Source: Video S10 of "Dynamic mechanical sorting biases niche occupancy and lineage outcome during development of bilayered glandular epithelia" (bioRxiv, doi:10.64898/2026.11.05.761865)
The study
The authors use mouse embryonic gland explants and organoids, live imaging and genetic or drug perturbations to study how cells of two-layered glands (outer basal, inner luminal) are positioned and acquire their fate.

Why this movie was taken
It is part of the tests of whether pathways that regulate lineage also affect cell movements. Two mouse mammary organoids, grown in Matrigel from sorted basal cells, are shown side by side: left, DMSO (control); right, DAPT, a Notch inhibitor (10 µM in the matching figure). Treatment began at time 0 (day 5 of culture) and was kept on throughout. Grey signal is NLS-mKate2, which marks nuclei; there is no fate or membrane marker. Images are optical sections from light-sheet stacks, so nuclei can enter or leave the plane. Stacks were taken every 5 min; the printed clock, read as h:min, runs from 00:00 to 11:55. Scale bars 25 µm.

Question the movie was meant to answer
How do nuclei move and change position between the outer and inner parts of the organoid, with and without Notch inhibition?

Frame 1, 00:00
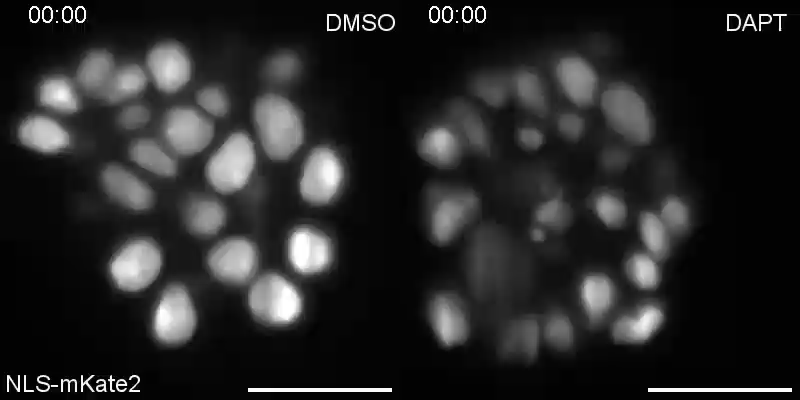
Each organoid grew from basal cells, which are normally contractile and sit against the basement membrane. In other work, basal cells removed from the gland regain plasticity and can produce inner, luminal cells as well as an outer basal layer. Notch signalling favours luminal fate: a ligand on one cell activates the receptor on its neighbour, and γ-secretase then frees the intracellular domain that enters the nucleus. DAPT blocks that cut, so the experiment asks whether cells still travel between outer and inner positions when this fate signal is lost. NLS-mKate2 reports where nuclei are, not which lineage they belong to.

Treatment is only starting, so differences now reflect the individual organoids, not the drug. The control, roughly 55 µm across, is a cluster of smooth oval nuclei both at the rim and inside, with no clear lumen in this plane. In the organoid about to receive DAPT, most nuclei line the periphery around a sparser, dimmer interior, which could be a lumen or unlabelled or out-of-plane cells. Small, compact bodies inside it may be dying-cell fragments. The large, faint, diffuse patch in its lower interior is probably a dividing cell whose nuclear envelope has opened and released mKate2 into the cytoplasm, though an out-of-focus nucleus is possible.

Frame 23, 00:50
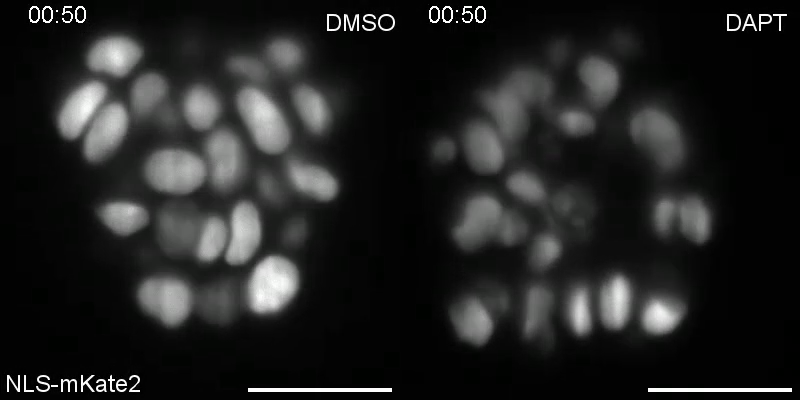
Both organoids are still growing and turning over cells, and cells at different depths can divide. In the control, a large interior nucleus is intact at 00:30 and replaced by a wide, faint disc at 00:35, as expected when mitotic nuclear envelope breakdown lets NLS-mKate2 spread through a rounded cell. A similar disc appears at the lower rim at the same time, probably a second mitosis. A narrow dim body lies within the interior disc by 00:50, but daughters cannot yet be assigned to either cell.

In the DAPT organoid, the diffuse patch seen at the start splits by 00:05–00:10 into two areas holding short bars, which brighten into two small nuclei, probably daughters reimporting mKate2; this supports the earlier reading of mitosis. Just above it, a second cell is diffuse across about 10 µm at 00:05–00:10 and shows one compact nucleus at 00:15, probably another mitosis with an unseen sister. Nearby, a lumpy central nucleus breaks into small bodies and fades, suggesting apoptosis.

Control nuclei also shift, elongate and change neighbours, but single sections cannot separate radial movement from tissue rotation. Fifty minutes is probably too early to credit DAPT with these differences.

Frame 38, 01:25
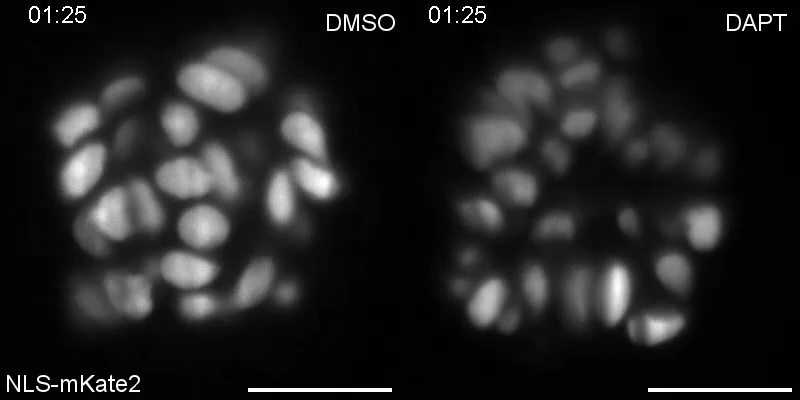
Division continues in both organoids, so blocking γ-secretase has not stopped the cell cycle, and new daughters must be fitted among existing neighbours. In the control, the interior mitosis from 00:50 ends with two small, dim nuclei by 01:00, probably daughters, supporting that reading. A nucleus at the lower rim then gives way to a broad, faint disc between 01:10 and 01:15, and brighter bodies re-form there by 01:25. The clearest division under DAPT is near the upper rim: mKate2 spreads through a large rounded cell by 01:05, and two nuclei regain it by 01:25, both still near the periphery.

Control nuclei travel unevenly. One curved nucleus swings from the interior toward the lower rim, while another slides along the upper side, each covering roughly 11 µm as central nuclei barely shift. This argues against simple in-plane rotation and suggests cells rearrange locally, although movement in depth could contribute. In the DAPT organoid, several elongated lower nuclei hold position; whether that reflects the drug is still unclear. Its central fragmented body fades further, consistent with apoptosis.

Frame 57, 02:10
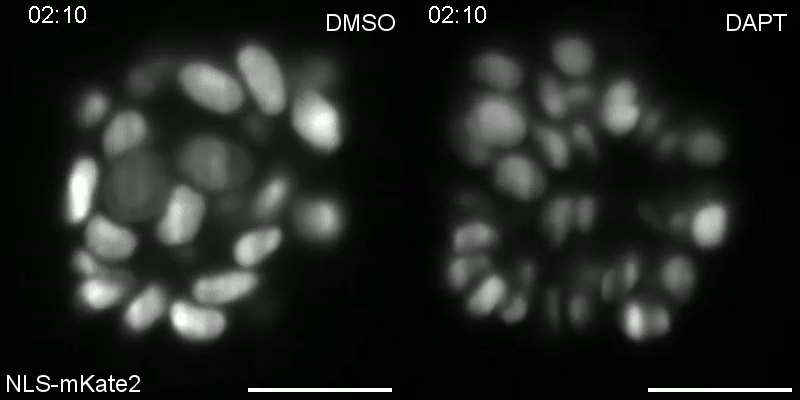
Three interior control cells probably enter mitosis in quick succession, so proliferation in this plane is now concentrated inside the organoid. A nucleus near the upper right side gives way to a wide, faint disc by 01:55. The left interior nucleus dims and releases its mKate2 into a rounded cell by 02:00, and the central one does the same by 02:10. No daughters are visible yet. A neighbouring nucleus curves around the left cell, probably indented as cortical tension and swelling round it up.

Around them, peripheral nuclei spread into a more continuous, mostly rim-parallel layer. A lower interior nucleus shrinks and fades without fragmenting, so it more likely left the plane than died.

Under DAPT, no cell clearly enters mitosis here, but one section of one organoid cannot make that a drug effect. The elongated lower nuclei I described as holding position now dim, narrow and change spacing, so they too are mobile. The central nucleus resolves into two without a diffuse phase, possibly overlapping neighbours separating.

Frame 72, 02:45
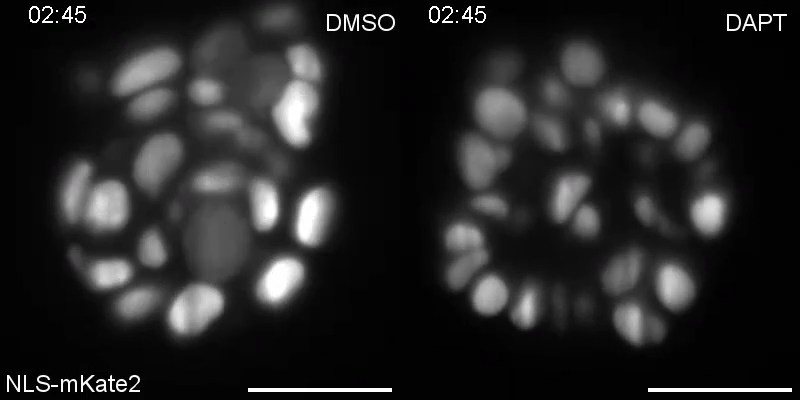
Control cells finish some divisions as others begin, so growth and local rearrangement are tightly coupled. By 02:20 a bar-shaped nucleus occupies the left mitotic site, probably one daughter. The central mitotic cell stays diffuse until about 02:25, becomes two-lobed by 02:35, and is followed by two flattened nuclei about 10 µm apart at 02:40–02:45. They are probably daughters re-importing mKate2.

Near the top, an oval nucleus disperses by 02:20 and its elongated neighbour probably follows by 02:30. Mitosis is therefore no longer confined to the interior. In the lower interior, a nucleus present at 02:35 disperses by 02:40 and its cell stays round and diffuse. Meanwhile, a pear-shaped interior nucleus drifts about 10 µm and becomes indented beside the dividing central cell, as expected if mitotic swelling pushes neighbours aside, though active migration could contribute.

Under DAPT, no clear mitosis appears. An upper-left nucleus seems to shift several micrometres outward, but overlap there makes its identity uncertain. Two nuclei come into view along the upper-right rim, making the ring around the sparse interior more continuous.

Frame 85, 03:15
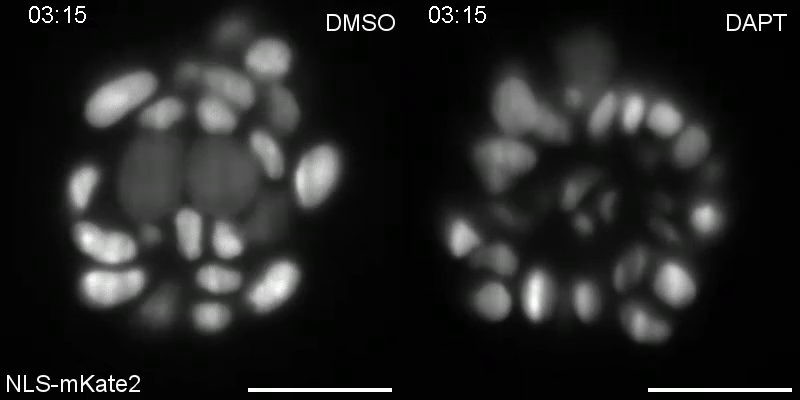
Control cells keep dividing in the interior, and each division reshapes the space around it. The lower rounded cell separates into two faint areas by 02:55, one deeper and one nearer the rim; a small nucleus brightening near the rim from 03:05 is probably a daughter, the other is not traceable. Two nuclei nearby shift several micrometres toward the space it leaves.

The drifting pear-shaped nucleus rounds up by 03:00 and disperses by 03:05, so part of its earlier movement may have been preparation for mitosis. A second round nucleus, apparently arriving from another depth, follows by 03:10. The two mitotic cells now abut, crowding neighbours around them. Near the top, narrow nuclei replace the diffuse cells by 02:50, probably daughters.

Under DAPT, an outermost nucleus disperses by 03:00 and stays diffuse, so mitosis continues there, at the rim. The central pair dims into smaller bodies, suggesting death, though exit from the plane remains possible.

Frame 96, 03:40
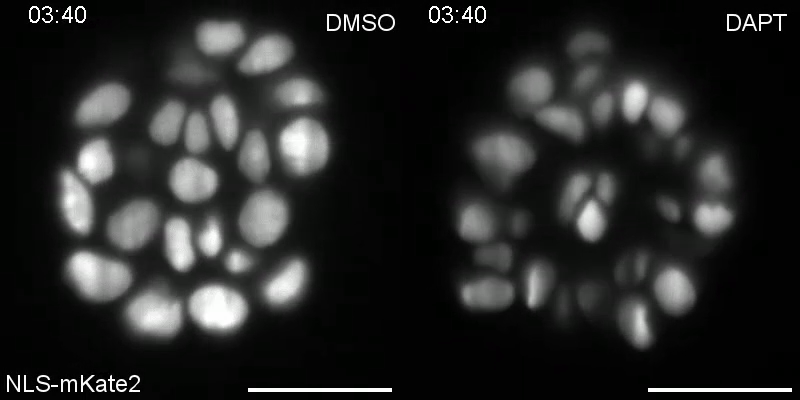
The two abutting control cells leave mitosis almost together, refilling the interior with four nuclei. The left cell separates into two diffuse areas by 03:20 and contains two bar-shaped daughters about 12 µm apart at 03:25. Two more bars appear where the right cell was, probably its daughters. All four brighten and round up by 03:35, as expected when rebuilt envelopes reimport mKate2 and chromatin decondenses. One daughter then occupies the centre; the others settle around it, still in the interior, so these divisions place no nucleus at the rim here.

Two lower-rim nuclei enlarge and brighten, most likely coming into the plane. A lower interior nucleus narrows and shrinks, which could be crowding, exit from the plane or early death.

Under DAPT, the outermost diffuse cell re-forms a dome-shaped nucleus by 03:25; the nucleus just inside may be its sister, but it brightened first. The central bodies brighten again beside a newly visible teardrop nucleus, weakening my earlier reading of death and favouring movement in depth.

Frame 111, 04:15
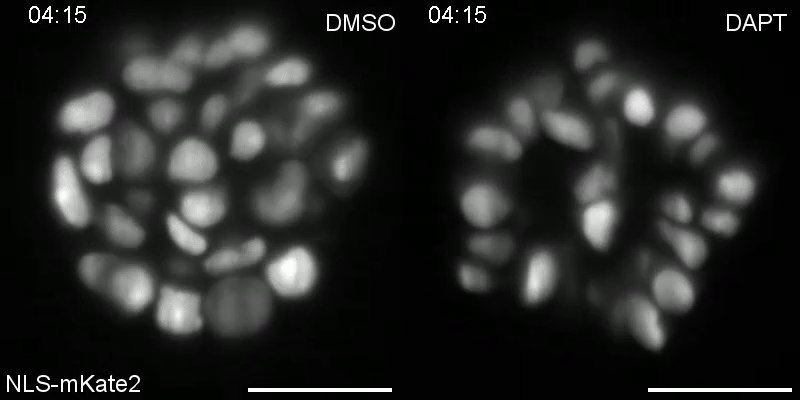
Control cells at the rim now take over the dividing, and their swelling deforms the layer. The upper-right rim nucleus releases mKate2 into a large rounded cell by 03:50. By 04:15 a small bright nucleus has re-formed at the outer edge, probably a daughter kept in the outer layer; its sister cannot be assigned. A lower-rim nucleus disperses by 04:05 into a disc about 12 µm wide and stays diffuse. The nucleus beside it becomes boxy and an interior one, which came into view only at 03:40, stretches across its inner side, as expected if mitotic rounding squeezes neighbours. The nucleus that had narrowed and shrunk lies just above it, slides a few micrometres inward and enlarges again by 04:15, so it was probably moving in depth rather than dying.

Under DAPT, no clear mitosis appears. The central teardrop nucleus persists and enlarges, while an upper nucleus elongates inward, so a column of nuclei nearly reaches the rim, with dark spaces either side. More nuclei appear inside the right rim. Cells therefore still rearrange, though movement in depth could explain some of this.

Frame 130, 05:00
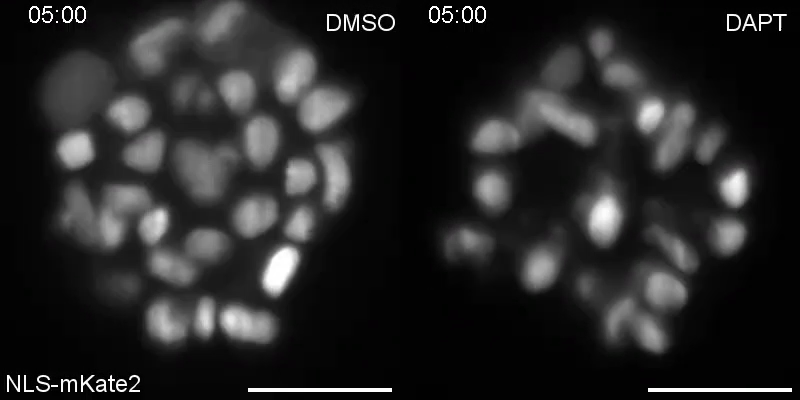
Control rim cells divide in a near-continuous series, and most traceable daughters stay in the outer layer. The lower disc dims and a small faint nucleus follows by 04:30, probably a daughter. Its right neighbour has dispersed by 04:25 and pinches into an inner and an outer lobe by 04:40; a nucleus re-forms at the rim by 04:45, while the inner daughter cannot be traced, so this oblique division may have sent one inward. The boxy nucleus disperses by 04:40 and one nucleus re-forms at the rim in its place by 05:00, so its boxiness may have been mitotic preparation rather than squeezing alone. The narrow nucleus beside it was already there and is the earlier daughter, now flattened between its neighbours; the boxy cell's second daughter is not seen. Rim cells at the top and upper left disperse too, the latter bulging outward as it rounds. The central nucleus now dims and loses its edge, possibly starting mitosis.

Under DAPT, no clear mitosis appears. The central column thins to one bright nucleus as its upper partner fades, probably leaving the plane. The sparse, ringed interior persists, but it predates treatment.

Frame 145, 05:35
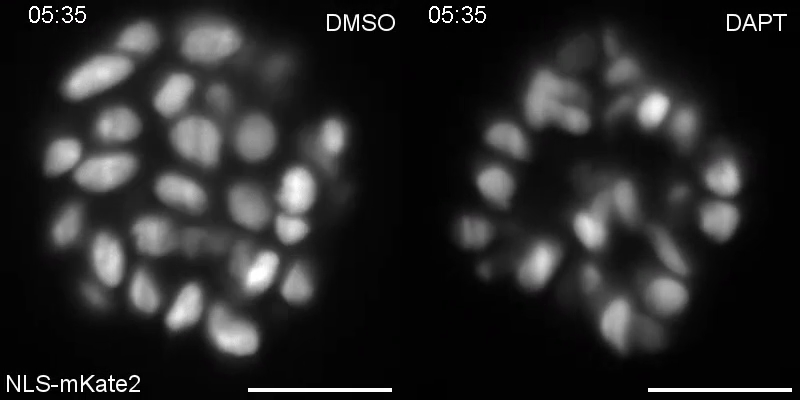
Control cells now refill the outer layer partly by sliding along it. The swollen upper-left cell fades from this plane by 05:10–05:15 with no daughters traceable, and an elongated upper-rim nucleus moves roughly 12 µm around the edge into that region, mostly after 05:20. At the upper right, nuclei dim and a gap opens. The central nuclei shift less, so simple in-plane turning is a poor explanation, although tilting in depth could contribute.

Inside the control, the central nucleus gives way to a faint area with a bright bar beneath it by 05:05. A nucleus brightens within that area from 05:15. They could be daughters of a mitosis already advanced at 05:00, but arrival from another depth is possible. The lower interior nucleus enlarges until 05:20, then breaks into faint patches, so it probably enters mitosis or leaves the plane. Just inside the lower-right rim, a faint round body about 10 µm wide appears by 05:20 and shrinks by 05:35; no nucleus preceded it here, so it may be a mitotic cell entering the plane.

Under DAPT, the ring keeps its arrangement while the bright central nucleus drifts and dimmer nuclei appear beside it. Interior nuclei therefore remain mobile, and no mitosis is clear.

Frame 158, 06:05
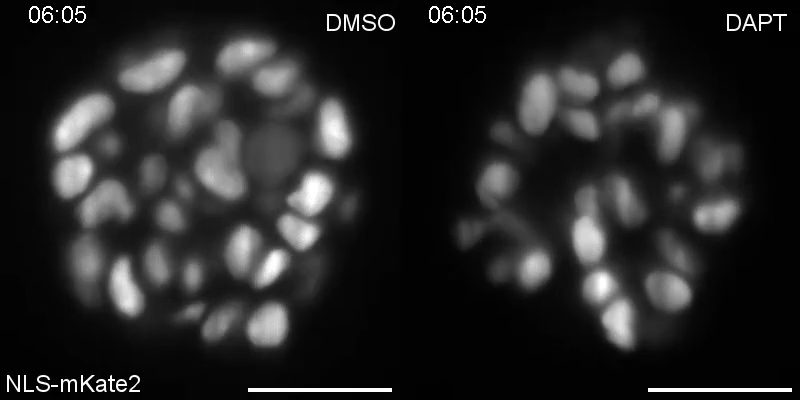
Control interior cells still divide, and a neighbouring nucleus deforms around the new mitosis. The round nucleus at the upper right of the interior dims from 05:45, and by 05:55 its mKate2 fills a wide disc that stays diffuse. The large nucleus beside it lengthens, then forms a comma with a thin neighbour against the disc by 06:05; rounding pressure probably contributes, though the two nuclei may simply overlap.

Rim nuclei close the upper-right gap by 06:00, leaving an outer layer more parallel to the edge. One brightens out of a faint patch, so it could be a post-mitotic cell or an arrival from depth. Several central nuclei shrink and fade together while a lower-rim nucleus grows into view, favouring a tilt or shift in depth over separate inward or outward migrations.

Under DAPT, no mitosis is clear. A small nucleus brightens between the central one and the lower rim, completing a column across the sparse interior, and the upper-left cluster resolves into separate nuclei. Inner and outer positions therefore remain connected by cells, but no nucleus is traceable between them.

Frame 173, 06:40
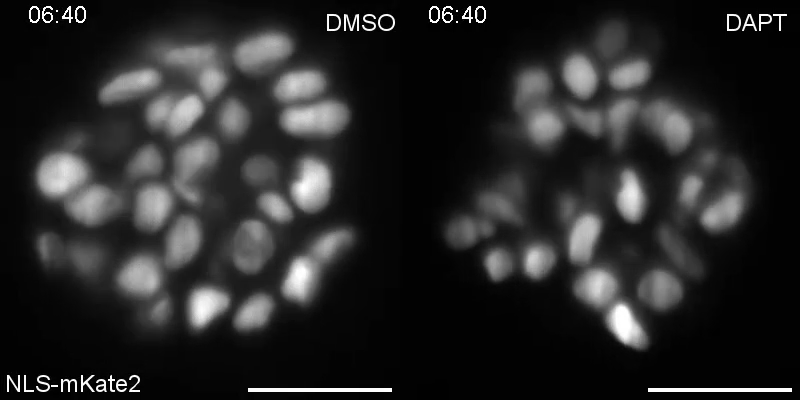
Control interior cells divide in relay, and nuclei also change depth near the rim. The faint disc re-forms a small nucleus by 06:15, as the comma-shaped nucleus beside it releases its mKate2 into a wide rounded cell. A nucleus and a thin bar at that site by 06:35 are probably its daughters, still interior. Part of the comma shape may therefore have been mitotic preparation, not only squeezing by its neighbour.

A thin, bright nucleus just inside the lower-right rim holds position until 06:20 and is gone at 06:25, when a blurred nucleus appears about 7 µm nearer the edge, then sharpens and enlarges. Few nuclei move even 5 µm between stacks and no intermediate position is seen, so one nucleus leaving the plane as another enters is at least as likely as outward relocation. The left-rim nucleus rounds and bulges outward, perhaps nearing mitosis.

Under DAPT, no mitosis is clear. The central nuclei move apart, breaking the column, and an upper-left nucleus resolves into outer and inner ones without a diffuse phase, favouring overlap or movement in depth. Local movement therefore persists.

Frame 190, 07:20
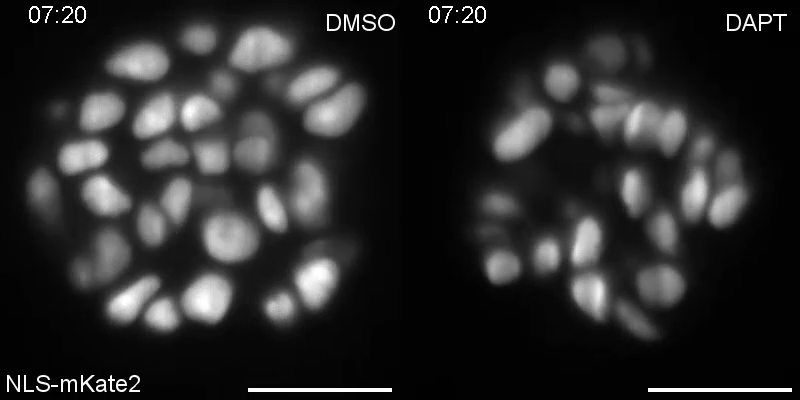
Control interior cells now rearrange more than they divide: two elongated nuclei in the left-central interior exchange places. The lower one narrows and slides up about 7 µm beside its neighbour, which moves down; they lie side by side by 07:00, overlap at 07:10 and separate in reversed order by 07:20. Opposite paths rule out simple rotation and favour cells squeezing past each other, probably using actomyosin and adhesion remodelling, although motion in depth may help.

The left-rim nucleus I thought was nearing mitosis instead flattens to a bar and shifts a few micrometres inward as another appears outside it, so its rounding was not mitotic. The large lower-interior nucleus swells without dispersing, possibly before division. At the upper-right interior, a nucleus fades into two dim bodies, suggesting overlap or mitosis.

Under DAPT, no mitosis is clear. A slender, dim interior nucleus shortens, brightens and shifts about 4 µm inward, while outer-left nuclei fade, probably leaving the plane. The interior stays sparse, but local movement continues.

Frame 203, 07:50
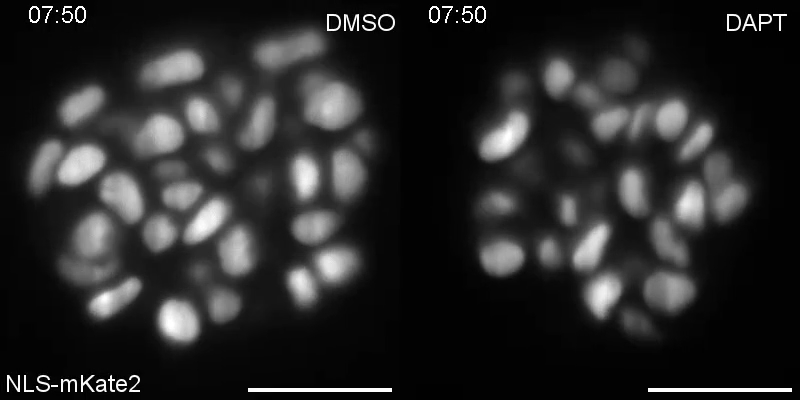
Control cells at the rim now travel around the organoid faster than the core. Nuclei along the top and bottom move steadily about 5–6 µm in the same clockwise sense, and one on the left edge about 4 µm, while several central nuclei barely shift. The outer layer therefore probably shears past the interior, perhaps by cells crawling on matrix; whole mammary acini are known to rotate in Matrigel.

Cells also change plane. A narrow right-interior nucleus drifts up and fades, as a slender one brightens near the centre. On the right, a kidney-shaped nucleus resolves into two without dispersing while another appears outside it, which favours overlap and movement in depth. The large lower-interior nucleus, which I thought might divide, instead shrinks and turns lumpy without releasing mKate2; it is probably leaving the plane, though early death is possible.

Under DAPT, no mitosis is clear. Most rim nuclei shift less than 3 µm as the crowded upper group spaces out, and a small interior nucleus brightens. One organoid cannot make this slower movement a drug effect.

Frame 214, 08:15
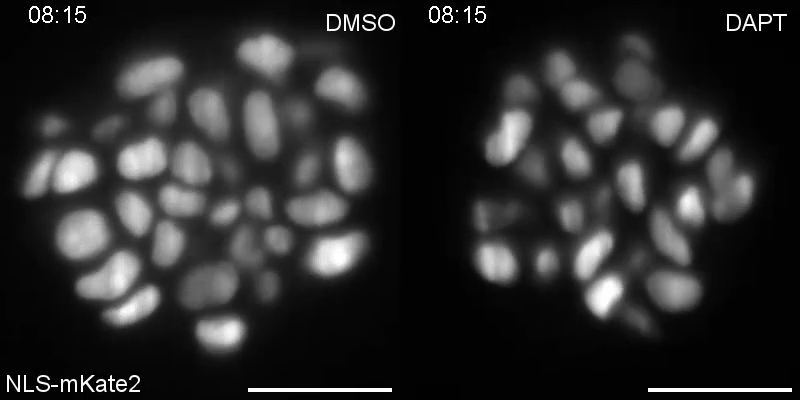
Control cells now turn largely together, with local rearrangement superimposed. Top nuclei move left, bottom ones right and right-side ones up, so the clockwise slide of the rim has reversed into an anticlockwise drift, typically about 3 µm at the rim and reaching about 7 µm at the lower edge. Nuclei around the core shift the same way by about 2 µm, so a pure shear of rim past core no longer fits. Cells crawling on matrix could drive this, but membranes and adhesions are unseen.

One nucleus goes against the flow: beside the lower rim, it swells and moves about 4 µm inward as the rim nucleus slides beneath it, probably a local exchange. By 08:15 it is broad and dim, perhaps approaching mitosis or changing depth. The lumpy interior nucleus fades to a crescent, leaving exit or death open, while several upper nuclei enlarge into view.

Under DAPT, no mitosis is clear and most nuclei shift only 1–2 µm. Nuclei start to brighten inside the ring, raising the share of the inner zone covered by nuclei from about 32% to 45%; they sharpen almost in place, which suggests a change of depth.

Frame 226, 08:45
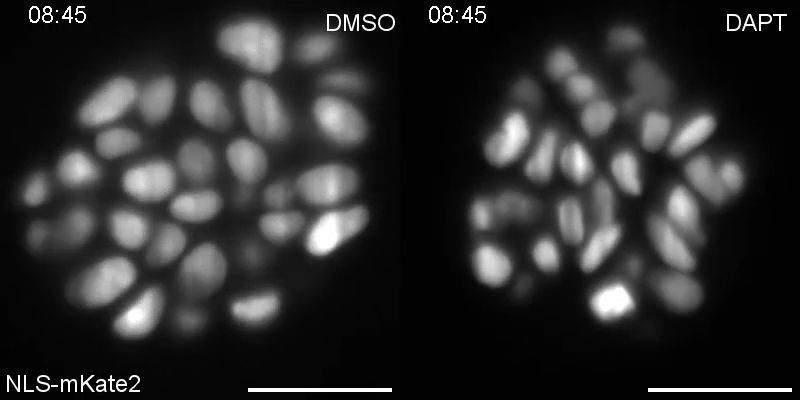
Control cells keep drifting in the anticlockwise sense seen at 08:15, but the turning is now uneven. Nuclei travel roughly 7–9 µm at the upper left, right and lower rims, while those along the left edge, the lower left and part of the upper right barely advance; the core shifts about 2 µm. Rotation of the organoid as a block would carry the whole rim together, so arcs of the rim probably slide past stalled neighbours, perhaps by crawling on matrix.

The broad, dim nucleus near the lower rim brightens again with a smooth outline, which favours a change of depth over approaching mitosis. A central nucleus also grows into view while faint neighbours fade. The large round left-rim nucleus dims by 08:40 and is a faint, two-lobed patch by 08:45. It never spreads into a wide, even disc, so leaving the plane is as likely as mitosis.

Under DAPT, the centre fills: several slender interior nuclei brighten almost in place, raising nuclear cover of the inner zone from about 45% to 59%. No dispersal precedes them, so arrival from depth, not division, best explains it. Most nuclei shift only 1–3 µm. A lower-rim nucleus becomes compact and very bright, perhaps condensing or entering focus. An upper diffuse patch changes shape irregularly; mitosis is unproven.

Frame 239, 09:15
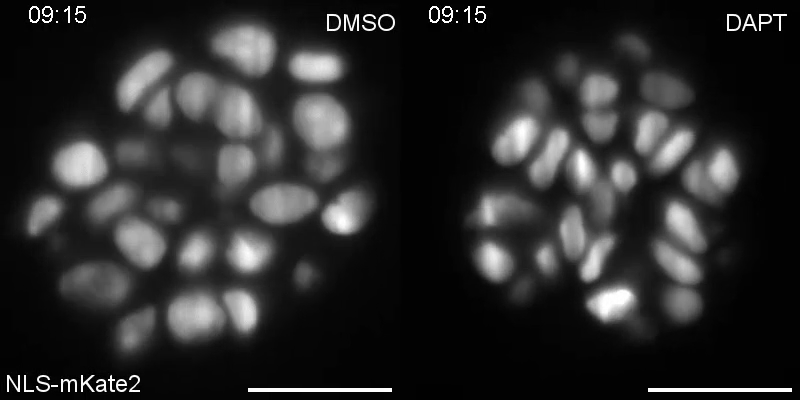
Control cells no longer turn together; local rearrangement now dominates. Left- and right-side nuclei continue anticlockwise, but an elongated upper-left nucleus moves about 8 µm the opposite way, passing outside its neighbour, and a lower-rim nucleus also reverses. The clearest radial movement is a large oval nucleus beside the right rim, which travels about 8 µm inward without dispersing as a bright nucleus slides up outside it. An interior position can therefore be gained without division, though fate is unseen.

Central nuclei fade while others brighten below, so the control is probably also rolling through the plane. The two-lobed left-rim patch resolves into a small outer body that fades and a faint inner one that brightens into an interior nucleus. They could be sisters of a radial division, but without a clear mitotic disc they may be neighbours changing depth. The large lower-left nucleus dims and mottles, perhaps nearing mitosis.

Under DAPT, most nuclei move less than 2 µm. The very bright nucleus changes outline without dispersing or fragmenting, so imminent division or death looks less likely. The upper patch becomes one smooth, dim nucleus, leaving mitosis unproven.

